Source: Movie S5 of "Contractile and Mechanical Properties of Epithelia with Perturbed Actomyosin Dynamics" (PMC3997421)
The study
The authors film dorsal closure in living Drosophila embryos, when a gap in the dorsal epidermis, covered by an extra-embryonic epithelium called the amnioserosa, is closed. They alter myosin phosphorylation or actin polymerization in the amnioserosa, and use cell tracking, laser cuts, photobleaching and live reporters to study how its cells contract and what their mechanical properties are.

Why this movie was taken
It is the wild-type reference for the actin reporter, to be compared with films of embryos with altered actin or myosin activity. The embryo carries sGMCA, the actin-binding domain of Moesin fused to GFP, which reports F-actin (grey; brighter means more reporter signal). There is one panel and one channel, with no laser cut described. Frames are 10 s apart, and the printed clock runs from 0 to 590 s. Scale bar 20 µm. The exact stage within dorsal closure, the embryo's orientation and whether frames are projections are not stated for this movie.

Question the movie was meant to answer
Where is F-actin in wild-type amnioserosa cells, and does its distribution change over about ten minutes, and if so how?

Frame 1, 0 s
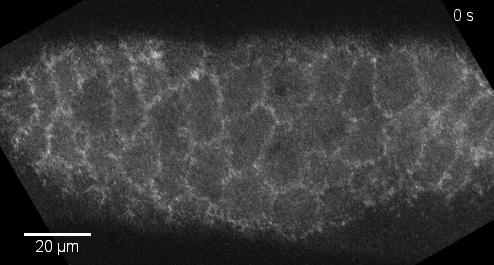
The amnioserosa is a one-cell-thick sheet of large, flat cells that fills the dorsal gap between two flanks of epidermis. Its cells are joined by adherens junctions, which anchor a belt of F-actin, and beneath each apical surface lies a thinner medial actin mesh. From other work, myosin II pulls on both networks, and medial actomyosin assembles and disperses in pulses over a few minutes, so cell apices contract and relax while the sheet slowly shrinks and helps draw the epidermis closed. This unperturbed embryo sets the baseline: where sGMCA finds F-actin, and how fast that pattern turns over.

At this moment the sheet is intact and still broad, with polygonal cells mostly 12–18 µm across. F-actin is richest along cell borders, but unevenly: short bright stretches and clumps, some at vertices, alternate with faint gaps, so junctional actin is patchy, not a uniform cable. Most apices hold only a low, grainy signal, and a few are darker, suggesting a sparse medial mesh with few strong foci, though unbound reporter probably contributes. Denser, speckled actin lies toward the margins, where the sheet probably curves down toward the epidermis. Whether any cell is contracting cannot be judged from one frame.

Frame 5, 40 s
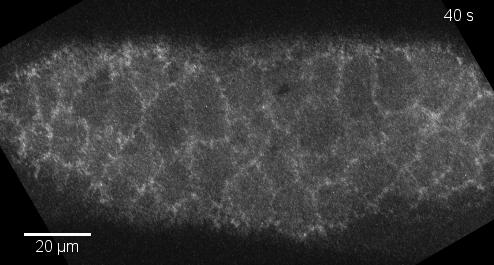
The amnioserosa cells are remodelling their F-actin within tens of seconds, and the central cell probably makes a first contraction. Grainy sGMCA over its apex rises about 30% by 40 s while the apex shrinks by roughly a quarter to a third. From other work, amnioserosa apices shrink as medial actomyosin gathers and widen as it disperses (PMC4656187), and this fits the first half of such a pulse. Its borders are faint at 30 to 40 s, however, and slight vertical movement of the thin sheet could also blur them.

Actin along individual borders rises and falls separately. The clump near the upper flank and the angled border of the central cell, both rich in sGMCA at 0 s, weaken by 40 s, while actin becomes more continuous around a small cell toward one end. The long borders between several neighbours persist but redistribute their bright stretches, so junctions outlast the actin patches they carry. This is probably local assembly, disassembly and myosin-driven clustering. The sheet stays intact and about as broad.

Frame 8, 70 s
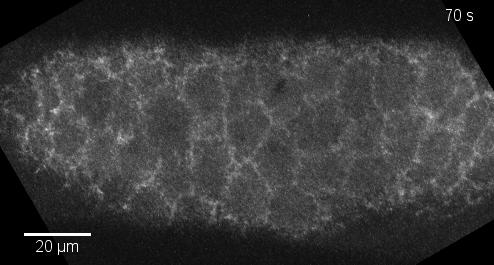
The amnioserosa cells keep shifting F-actin between borders, and two local accumulations build. Beside the large dark cell at the small-celled end, loose sGMCA signal gathers by 60 s into a compact clump a few micrometres wide, slightly weaker at 70 s. Nearer the centre, grain appears over the lower third of a tall cell's apex at 60 s and is a clear band by 70 s, bounded by borders that stay in place. This band is medial actin, whereas the clump could be medial or junctional. Myosin II probably draws filaments together in both, perhaps with new polymerization.

The central cell's apical grain has cleared by 70 s. Its outline is complete again and its apex starts to widen, as expected if its actin mesh has disassembled and let it relax. The large dark cell's neighbour gains grain over its lower part, and the oblique border above the dark cell fades. Such opposite changes in nearby cells argue against bleaching or uniform focus drift, though local tilting could contribute.

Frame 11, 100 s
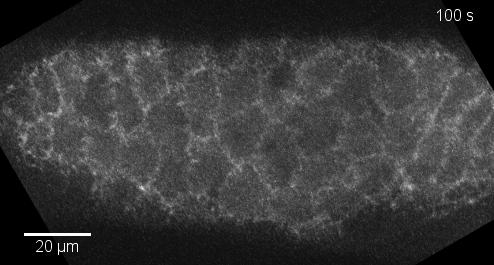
The tall amnioserosa cell near the centre carries out a medial F-actin pulse and narrows. The band of grainy sGMCA, still over its lower apex at 80 s, extends upward across the cell by 100 s, while its apex falls from about 240 to 195 µm². Filaments may flow along the cortex, or assembly may move ahead of disassembly; 10 s sampling cannot distinguish these. Its dark neighbour on the side of the small-celled end also fills with grain at 90 to 100 s and shrinks by about a fifth. In both cells actin builds as the apex narrows, which fits medial actomyosin pulling it in, although no myosin is seen here and local focus shifts could contribute.

The compact clump beside the large dark cell loosens by 90 s, having lasted about 40 s, and gives way to a short oblique strand. In the narrow cell there, apical grain strengthens to 90 s, then dims as a line forms along its lower border. Toward the opposite end, a vertex clump weakens while a long, straight border becomes nearly continuous.

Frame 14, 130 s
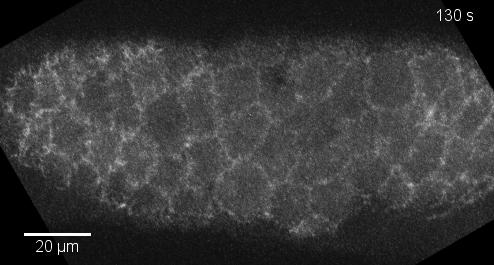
The tall amnioserosa cell near the centre finishes its contraction as its medial F-actin reaches a junction. Grain fills its upper apex at 110 s, then clears as a thick, sGMCA-rich stretch forms along its upper border by 120 to 130 s. Its apex is smallest at about 120 s, roughly 175 µm², a quarter below its size a minute earlier and 10 s after the apical signal peaks. Medial filaments probably joined the junctional actin, although separate disassembly and assembly would look similar. Its dark neighbour clears and begins to widen, so that pulse is relaxing.

In the half with smaller cells, another apex gains about 40% in grainy actin by 130 s and narrows, so cells are pulsing out of step. Nearby, a continuous border arc about 9 µm long at 110 s has mostly faded by 130 s, leaving a bright spot near one end; myosin may have drawn filaments there, or the rest simply disassembled. Toward the opposite end, the long straight border weakens while a clump forms beside it, perhaps partly through tilting.

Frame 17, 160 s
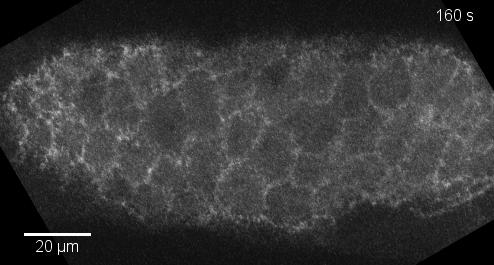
The amnioserosa's central cell contracts again. Grainy sGMCA over its apex rises about 30% by 140 s, then fades as actin strengthens around its outline, and the apex narrows from about 15 to 12–13 µm across, reaching its smallest size at 150 to 160 s. The medial actin therefore peaks 10 to 20 s before the apex is smallest, as expected if a contracting mesh pulls the junctions inward and then disperses. No myosin signal shows the force, and a local focus shift remains possible. A neighbour on one side becomes a clearly bounded, rounded cell.

The tall cell nearby does the opposite, clearing its apex and widening after its minimum at 120 s. Such opposite changes between neighbours are hard to explain by one movement of the whole sheet.

In the half with smaller cells, the corner focus left by the fading arc is gone by 150 s, and loose actin beside it gathers into a tighter, branched cluster at 160 s. Along the lower margin at the opposite end, parallel actin lines sharpen, possibly flattened cells or the epidermal edge.

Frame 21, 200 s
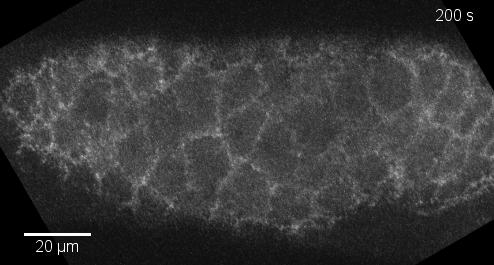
The amnioserosa's tall cell completes a contraction and relaxation, while F-actin builds along a connected chain of borders beside it. By 200 s the tall cell's apex is clear and back to about 245 µm², its size at 60 s, after the minimum at 120 s. This cycle of about 140 s lies within the 90–360 s reported for amnioserosa cells in other work (PMC4656187). The central cell, which contracted later, is still narrow at 200 s although its grain has gone.

From 170 to 190 s, sGMCA becomes nearly continuous along edges that meet at shared vertices around the central cell, and the cell below and beside it gains a sharp outline. Junctional assembly in response to tension passed between neighbours could explain the chain, though local movement into focus could too.

In the half with smaller cells, the branched cluster is lost by 190 s, and grain spreads over nearby apices by 200 s, rising about 30% in one, which fits medial assembly there. Toward the opposite end, a patch near the lower margin builds from 180 s and peaks at 190 to 200 s.

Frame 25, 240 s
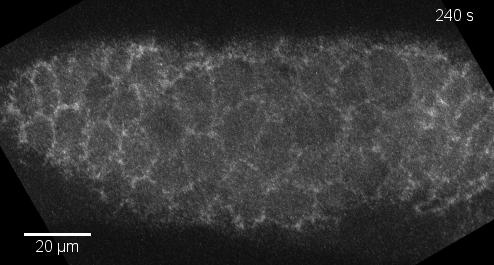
The amnioserosa's central cell now relaxes, while cells toward the small-celled end pulse in turn. The central apex widens from about 165 µm² at 200 s to almost 200 µm² by 240 s, returning to its size before the 140 s actin peak, so its contraction was reversible. The dark cell between it and the small-celled end fills with grainy sGMCA at 210 to 220 s, leaving only a small dark core, and clears again by 240 s. Its neighbour beside the large dark cell gains grain to 220 s and narrows by about a quarter. The large dark cell itself becomes grainier and narrower by 230 to 240 s.

Among the small cells, the grain seen at 200 s gathers into coarse patches, and by 230 to 240 s actin outlines a row of rounded cells about 9 µm wide with clearer apices. A medial mesh probably condensed and joined junctional actin, or disassembled as junctions gained filaments.

The chain of borders around the central cell thins from 210 s and is mostly faint by 240 s. The lower-margin patch also fades by 220 to 230 s.

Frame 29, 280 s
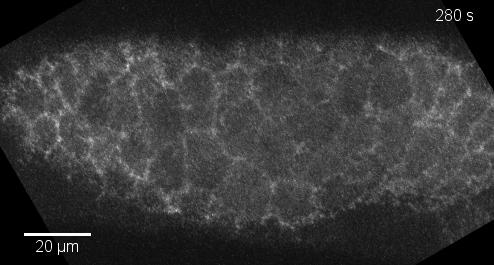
Two neighbouring amnioserosa cells at the small-celled end contract one after the other. The large dark cell is smallest at about 260 s, after its apical grain peaked at 230 to 250 s, then lengthens again to about 15 µm by 280 s as the grain clears. The cell below it, outlined by a bright upper border to 250 s, then fills with grainy sGMCA, and its apex shortens from about 14 to 8 µm while that border frays. The large cell's lengthening therefore probably combines its own relaxation with pulling by its contracting neighbour, though fading borders leave the outlines uncertain. F-actin also collects around a smaller adjoining cell, ringing it by 280 s.

Nearer the centre, cells regain borders from 260 s, including long, straight edges between tall neighbours, so the earlier loss there was reversible.

Along the lower margin at the opposite end, the parallel lines weaken. Just beyond them, faint stripes at right angles to the margin strengthen, probably the sides of epidermal cells coming into the imaged plane. The lines would then lie at or close to the junction between amnioserosa and epidermis.

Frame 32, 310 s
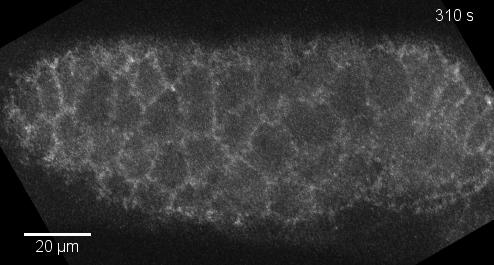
An amnioserosa cell just below the tall central cell shows medial F-actin crossing its apex as it contracts. Faint oblique strands appear over its upper part at 280 s, grain fills the apex at 290 to 300 s, about a quarter above its earlier level, and actin collects at its lower corner by 310 s. Meanwhile the apex shrinks from about 225 to 180 µm². Myosin probably carries the mesh along as it tightens, although assembly at one edge with loss at the other would look similar.

The large dark cell stays long with a clear apex, so its own contraction has relaxed. The ring around the small cell breaks into clumps by 300 s and is only fragments by 310 s, with no clear closing of the apex. A ring of junctional actin therefore need not mean a contraction.

Toward the centre, a loose patch at one cell's upper corner resolves into two thin borders, with a compact vertex focus at 310 s. A long, straight border persists throughout. The parallel lines return along the lower margin by 310 s, beside the stripes that probably mark epidermal cells.

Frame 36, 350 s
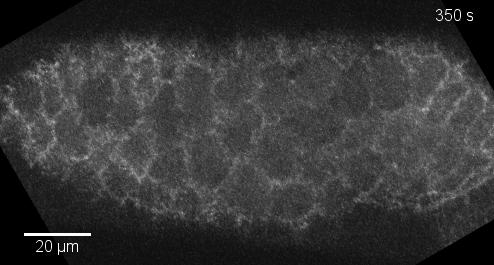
The amnioserosa cell that had just contracted near the centre relaxes: grain clears from its apex by 340 s, its outline sharpens, and it widens from about 180 to 200 µm². The dark cell toward the small-celled end widens too. Loss of medial actin again accompanies widening.

Below the large dark cell, a neighbour whose apex was grainy at 310 s becomes a dark area about 10 µm across by 350 s, and sGMCA sharpens into a short arc along its lower border. Meanwhile a grainy patch gathers over the adjacent cell, clearest at 340 to 350 s and probably medial assembly. Neither apex clearly shrinks yet.

The vertex focus near the centre weakens by 330 s, and the long straight border beyond it loses most of its actin except a spot near its lower end. A cell by the lower margin gains a continuous upper border instead. At the opposite end, slanting borders emerge by 340 s, outlining narrow cells. There the margin line and the stripes beyond it both strengthen, which suggests that more of the epidermal edge is coming into view.

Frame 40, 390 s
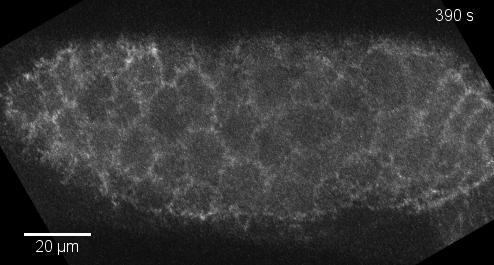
The tall amnioserosa cell near the centre contracts again. A faint band of grainy sGMCA crosses its lower apex from 360 s, as at 70 s, and the apex narrows from about 215 to 175 µm² by 390 s. The narrow cell beside the large dark cell also gains about a quarter in apical actin at 370 to 380 s and shrinks by a similar proportion by 390 s. The same cells thus pulse repeatedly.

Below the large dark cell, the lower-border arc draws into a compact spot by 360 to 370 s and disperses by 390 s as grain fills the recently cleared apex. Beside the large cell, a short border and its vertex thicken to 380 s, then break into clumps. Near the upper flank, a small cell's grainy apex clears by 370 s into an actin ring, which leaves two bright corner foci by 390 s. Medial filaments probably moved toward the junctions, though separate disassembly and assembly would look similar; this cell does not measurably narrow.

The lower margin becomes a more continuous line at one end by 390 s, with striped, probably epidermal, signal just outside it.

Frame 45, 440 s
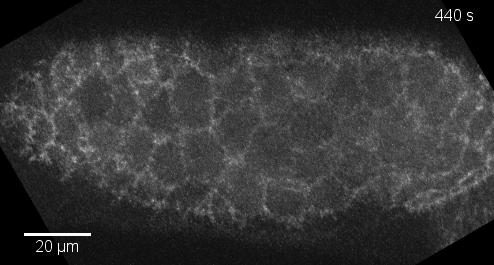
The dark amnioserosa cell beside the tall central cell gives one of the movie's clearest contractions. Its upper apex narrows from about 10 to under 9 µm between 400 and 430 s, and its area falls by about a quarter from its 370 s value, while grainy sGMCA over the apex rises by a third at 420 to 430 s. The tall cell widens meanwhile as its own grain clears. Medial actin peaks when the dark cell is smallest and neighbours change in opposite directions, as expected if a contracting apex pulls on a relaxing one.

The small cell near the upper flank passes from junctional foci back to apical grain by 430 to 440 s. A thin, straight strand about 7 µm long lies along or across its lower part from 410 s and has begun to shorten by 440 s. It could be a taut border or a filament bundle under the apex.

Toward the centre, linked borders sharpen at 410 to 420 s, then fade to a grainy patch at one vertex. By the lower margin, a cell gains a bright upper border with parallel strands from 430 s. Marginal outlines strengthen at the small-celled end.

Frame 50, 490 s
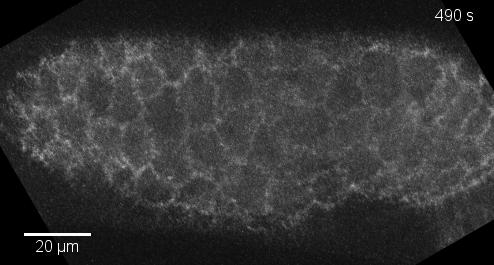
Two neighbouring amnioserosa cells, between the small-celled end and the centre, change width reciprocally. The tall cell narrows from about 11 to 8 µm, mostly after 460 s, and its apex is grainier by 490 s, while the adjoining dark cell widens from about 9 to 12 µm. The dark cell had been smallest at 430 s, so it is relaxing from its own contraction, and the tall cell's new contraction probably adds to its stretch by pulling on their shared junction. Their common border is faint at 470 to 480 s, so shifting focus is not excluded. The cell below the tall one also gains apical grain by 480 to 490 s, so contraction is not confined to one cell.

Above the pair, a short border gathers by 460 s into an sGMCA-rich, V-shaped junction with a cell by the upper flank. It persists to 490 s as its arms lengthen, perhaps bearing tension from several cells. Beside it, a grainy cell becomes outlined.

The lower-margin cell's bright upper border is lost by 460 s, while linked borders sharpen nearer the small-celled end from 470 s.

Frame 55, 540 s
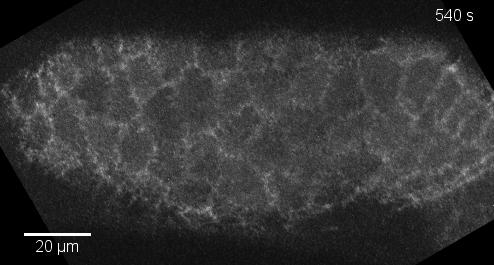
The tall amnioserosa cell completes another contraction cycle. Its grain peaks at 490 to 500 s, its apex is smallest at 500 to 510 s, and by 540 s the grain has cleared and the cell is wide again, about 240 µm², while its dark neighbour narrows slightly. Medial actomyosin probably assembled, pulled the apex in, and then disassembled to let it relax. Its minima at 120, 390 and 500 s show that contraction recurs. Local focus changes could exaggerate the widths. The V-shaped junction above the pair holds to about 510 s, then one arm fades while the other remains as an oblique border, so any shared tension was redistributed.

The narrow cell beside the large dark cell pulses next, its grain rising by about a fifth at 510 to 520 s and clearing by 540 s. At the small-celled end, a marginal cell gains an sGMCA-rich outline by 520 s, with a clear three-way junction at 530 s.

In the centre, borders build around a small cell from 530 s. Toward the opposite end, slanting borders reappear and a vertex focus persists from 510 s.

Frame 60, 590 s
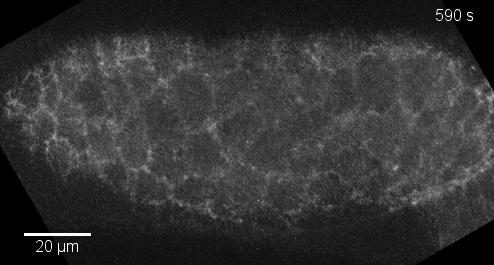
The amnioserosa cells end the movie still moving F-actin between borders, apices and vertices. In the centre, a cell toward the lower margin becomes well outlined at 560 to 570 s; by 590 s most of that outline has faded, leaving a compact sGMCA focus at its upper vertex and a long curved border running from it. Myosin may gather filaments toward that junction, though border loss alone would look similar. At the small-celled end, curved borders frame small marginal cells from 570 s, and the narrow cell beside the large dark cell becomes grainy again. At the opposite end, slanting borders are clear to 570 s, then fade with the vertex focus as the margin line thickens.

Over about ten minutes the sheet has narrowed by roughly 2–5 µm along much of its length, mainly because its lower margin moved inward, although focus on the curved edge could contribute. Junctional actin is patchy but the borders themselves mostly persist. Medial actin rises for about 40 s at a time, out of step between cells, and apices tend to be smallest 10 to 20 s after it peaks. These are probably contraction pulses.

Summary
The amnioserosa is a thin sheet of flat cells whose junctional and apical actin networks, pulled by myosin II in other work, help close the dorsal gap. Here it stays intact while its cells pulse. Grainy medial F-actin rises by roughly 10–40% over an apex for about 40 s, then clears, and the apex is usually smallest 10–20 s after the signal peaks. The tall cell near the centre shrinks by about a quarter from 60 to 120 s, recovers by 200 s, and contracts again at 390 and 500 s; its dark neighbour contracts at 430 s and recovers by 510–520 s. Neighbours are not synchronised. In two cells the actin crosses the apex and gathers at a border or corner (70–130, 280–310 s). Border actin also brightens, fades and gathers into vertex foci within tens of seconds (110–130, 170–240 s), while most borders themselves persist. The sheet narrows by roughly 2–5 µm along much of its length as its lower margin moves inward. At one end that margin becomes a continuous actin line with striped, probably epidermal, cells just outside it.

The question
The movie answers this in large part. F-actin lies mainly along amnioserosa cell borders and vertices, in broken stretches rather than uniform belts, with weaker grain over apices and denser signal near the margins and ends (0, 130, 280, 590 s). This general pattern lasts ten minutes, but the details change within tens of seconds. Individual apices fill with medial actin and clear repeatedly, most often every one to three minutes, and their area falls as the actin builds: at 110–120 s and 490–510 s in the tall cell, 140–160 s in the central cell, 300–320 s in the cell below the tall one, and 430 s in the dark cell. This agrees with the 90–360 s pulses known from other work (PMC4656187). Single cells are uncertain where borders fade, but the relation held across ten followed cells and was absent when one cell's actin was compared with another's area. Overall signal declines by about a fifth, probably mostly by bleaching. Focus and projection are unstated, and no myosin signal shows what drives the changes.

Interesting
1. Medial actin rises before an apex is smallest (110–120, 140–160, 490–510 s), and different cells do this at different times. This fits actomyosin meshes that pull junctions inward, then disassemble and let the apex relax. Confidence is fairly high for the timing, low for the cause. The study's wild-type film of myosin and E-cadherin shows the same relation between medial myosin and area; imaging actin and myosin together in z-stacks would give their order.

2. Medial actin sometimes travels, from the lower to the upper apex (70–130 s) or obliquely to a lower corner (280–310 s), and ends as a bright border or corner. Filaments may flow with the contracting mesh and feed the junction, or assembly may advance as a wave. Confidence in the movement is moderate; photoactivated actin would separate flow from a wave.

3. Actin along the lower margin becomes a continuous line at one end (150 s, then 330–590 s), weakening for a time around 280–300 s, with stripes at right angles to it appearing outside from about 240 s. In other work the boundary with the epidermis carries an actomyosin cable and epidermal cells elongate toward the amnioserosa (PMC9148979), so this is probably the leading edge coming into view. Confidence is moderate. An epidermis-specific marker would identify it, and laser cuts would test its tension.

